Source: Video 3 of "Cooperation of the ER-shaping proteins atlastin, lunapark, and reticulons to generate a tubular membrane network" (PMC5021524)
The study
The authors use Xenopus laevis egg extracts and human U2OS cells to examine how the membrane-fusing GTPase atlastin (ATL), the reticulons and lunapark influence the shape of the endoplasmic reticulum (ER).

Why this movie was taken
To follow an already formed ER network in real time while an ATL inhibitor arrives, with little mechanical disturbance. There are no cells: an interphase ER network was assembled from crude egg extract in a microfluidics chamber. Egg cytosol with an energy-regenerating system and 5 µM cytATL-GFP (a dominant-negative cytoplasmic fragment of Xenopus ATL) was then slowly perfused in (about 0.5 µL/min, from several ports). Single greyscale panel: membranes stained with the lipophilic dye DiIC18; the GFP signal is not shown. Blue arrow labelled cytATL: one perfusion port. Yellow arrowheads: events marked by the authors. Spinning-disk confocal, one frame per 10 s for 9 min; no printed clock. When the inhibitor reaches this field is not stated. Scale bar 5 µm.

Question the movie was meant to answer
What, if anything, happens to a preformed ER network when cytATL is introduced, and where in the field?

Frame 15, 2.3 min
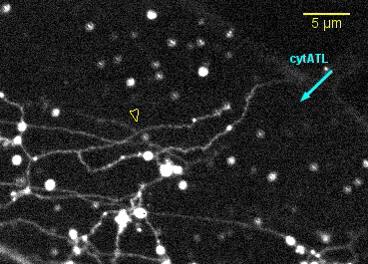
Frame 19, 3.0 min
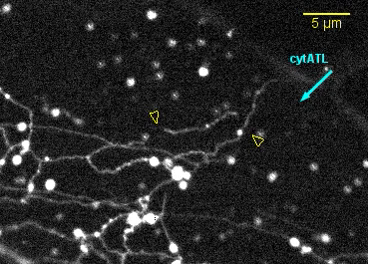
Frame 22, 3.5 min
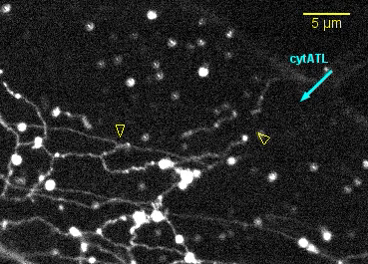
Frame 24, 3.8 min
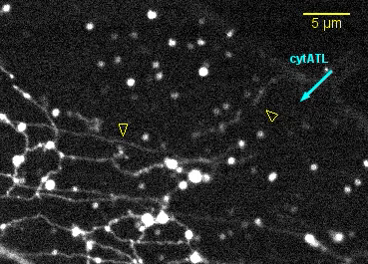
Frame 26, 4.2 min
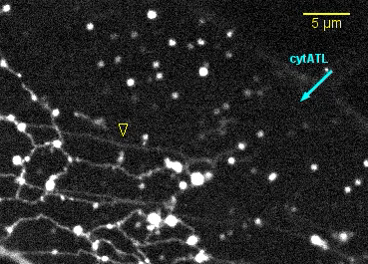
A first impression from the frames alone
Tubules are cut along their length, not only released at junctions. Seen: the upper tubule thins and parts beside a fixed body by 3.0 min, and the lower one parts just outside its travelling bright body by 3.5 min. Both leave network-side and port-side pieces. Known: blocking fusion would prevent repair but does not by itself cut a tube. Other work has reticulon cutting membrane tubes under stretch. Inference: a scission activity, normally masked by ATL fusion, may act where strain or a diameter step is concentrated beside a bright body. Other tubules slide off fixed bodies unbroken, so contact alone is not enough.

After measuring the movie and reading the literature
ER tubules break after the fusion inhibitor
Two of two long membrane tubules do break in two while the fusion blocker is being perfused, but the authors already arrowed both, and one of the breaks falls where a side branch had apparently let go 20-30 seconds earlier, so only the other is a candidate for a cut away from junctions.

The tests that would settle cause are missing: no buffer or inactive-inhibitor perfusion movie, no depth stacks and no reticulon signal. What follows is two events in one movie.

A preformed ER network in frog egg extract is perfused with an atlastin inhibitor. The first reader saw two outer tubules cut along their length beside bright bodies and suggested a hidden scission activity acting under strain.

Both breaks (2 of 2) are real. The upper tubule shows a small gap in frame 18 and a background-level gap from frame 19; the lower one parts between frames 21 and 22. In both, the two sides pull apart. Glass-fixed bodies hardly move, and focus is broadly steady apart from a brief dip at frame 19, after which the gap persists. Focus drifts from frame 24, so later fading is not all disassembly.

One of the two is not a clean mid-tubule cut. A side tubule met the upper one in frames 14-15 and was free by frame 16. The break lies within about 3 px of that point: 54.7 against 56-57 px from a riding bright spot, and 63.6 against 61 px from the network corner. Counter-evidence: the side tubule is clear in only two frames, so it may merely overlap; the spot moved relative to the tip; chance alone gives 6.5-13%; and the fixed body is just as close. The lower break has no visible branch and is the better candidate, but its site is uncertain by about 2 µm.

The strain idea is not supported. The upper contour went from 159 to 156 px and the lower outer segment from 76 to 64 px, although the latter rose to 68 px just before breaking. Recoil suggests tension, which was not measured. Up to 29% of the upper tubule lies near some bright body, so proximity in two cases is weak.

The authors arrow both events in Figure 3 as 'detachment or breakage', while their text stresses untethering and calls mid-tubule fission rare. Their buffer and R232Q controls are static endpoints. The nearest paper I opened, PMC6876568, shows reticulon-driven mid-tubule scission with opposite recoil, counterbalanced by atlastin, so the general idea is in print. None of three other movies can test it.

What is left is a modest lead from one event: a lost branch may mark where a tubule soon breaks. Fast stacks with buffer and R232Q perfusion, mapping breaks against earlier junctions, would test it.

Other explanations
1. Reticulon-type scission under stretch beside a body (about 20% as cause of at least one break). For: PMC6876568 reports mid-tubule scission with opposite snapping, and nanotube fission near membrane reservoirs; lower segment lengthened 64 to 68 px in its last frame. Against: no net elongation, no reticulon signal, upper cut at a recent branch point.

2. Snagging on the glass-fixed body, mechanical tearing (about 25% for the upper break). For: the tubule drifts onto the body in frames 15-16 and breaks at its downstream edge; body-to-spot distance rises 54 to 58 to 61 px in frames 16-18. Against: total contour does not lengthen, so this can be sliding.

3. Chance proximity to a bright body: 17-29% of the upper tubule lies within 8 px of one; two cases carry little weight.

4. Chance proximity to the branch point: 6.5-13%.

5. Out-of-plane loop: under 10% for frames 18-22; both ends recoil and static bodies stay visible and little changed.

6. Dye/light damage or flow without inhibitor: not excluded. Static buffer and R232Q networks stay intact, which argues against collapse but not against a few breaks under perfusion.

7. Free-end retraction only: explains later shortening, not the first gap.

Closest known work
NEAREST OPENED: PMC6876568 (Espadas 2019, passages read): reticulon-driven scission of individual COS-7 ER tubules near the ends and in the middle, with localized constriction and opposite recoil; atlastin counterbalances it in fly; nanotubes break near reservoirs on elongation. Same: mid-tubule breaks, recoil, fusion/fission balance. Differs: reticulon overexpression or purified protein, not acute atlastin block in extract. Left as new: at most one event in which a break follows branch loss at about the same point.

PMC5021524 (source, opened): same movie, 'detachment or breakage'.

PMC5021519 (eLife Insight, passages opened): the network can disassemble spontaneously; no dedicated splitting protein identified.

PMC5576516 (friction-driven scission, not opened, abstract opening only): tube elongation under a scaffold; not ER or atlastin.

PMC5517149 (RTN3, not opened, abstract opening only): long RTN3 oligomerization fragments ER tubules.

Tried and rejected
- Pre-break stretching: no net lengthening, though the lower segment rose 64 to 68 px in its last frame.
- Pre-break thinning: none beyond ordinary variation.
- Defocus or stage drift as cause of the gaps: rejected for frames 18-22 despite a one-frame index dip at 19; accepted as contributor to fading after frame 24.
- Body-proximity enrichment: not testable with two events.
- Lower break at the old contact with the upper tubule: 46 px away, not a match.
- Proof that the third tubule was fused to the upper one: not obtained; clear in frames 14-15 only.
- Second fixed landmark on the upper tubule: no small peak could be followed reliably through frames 14-18.
- Other movies as controls: wrong stage or too short.
- Spot picks in frames 8-12 of a check landed on the lower tubule's bead and were discarded.

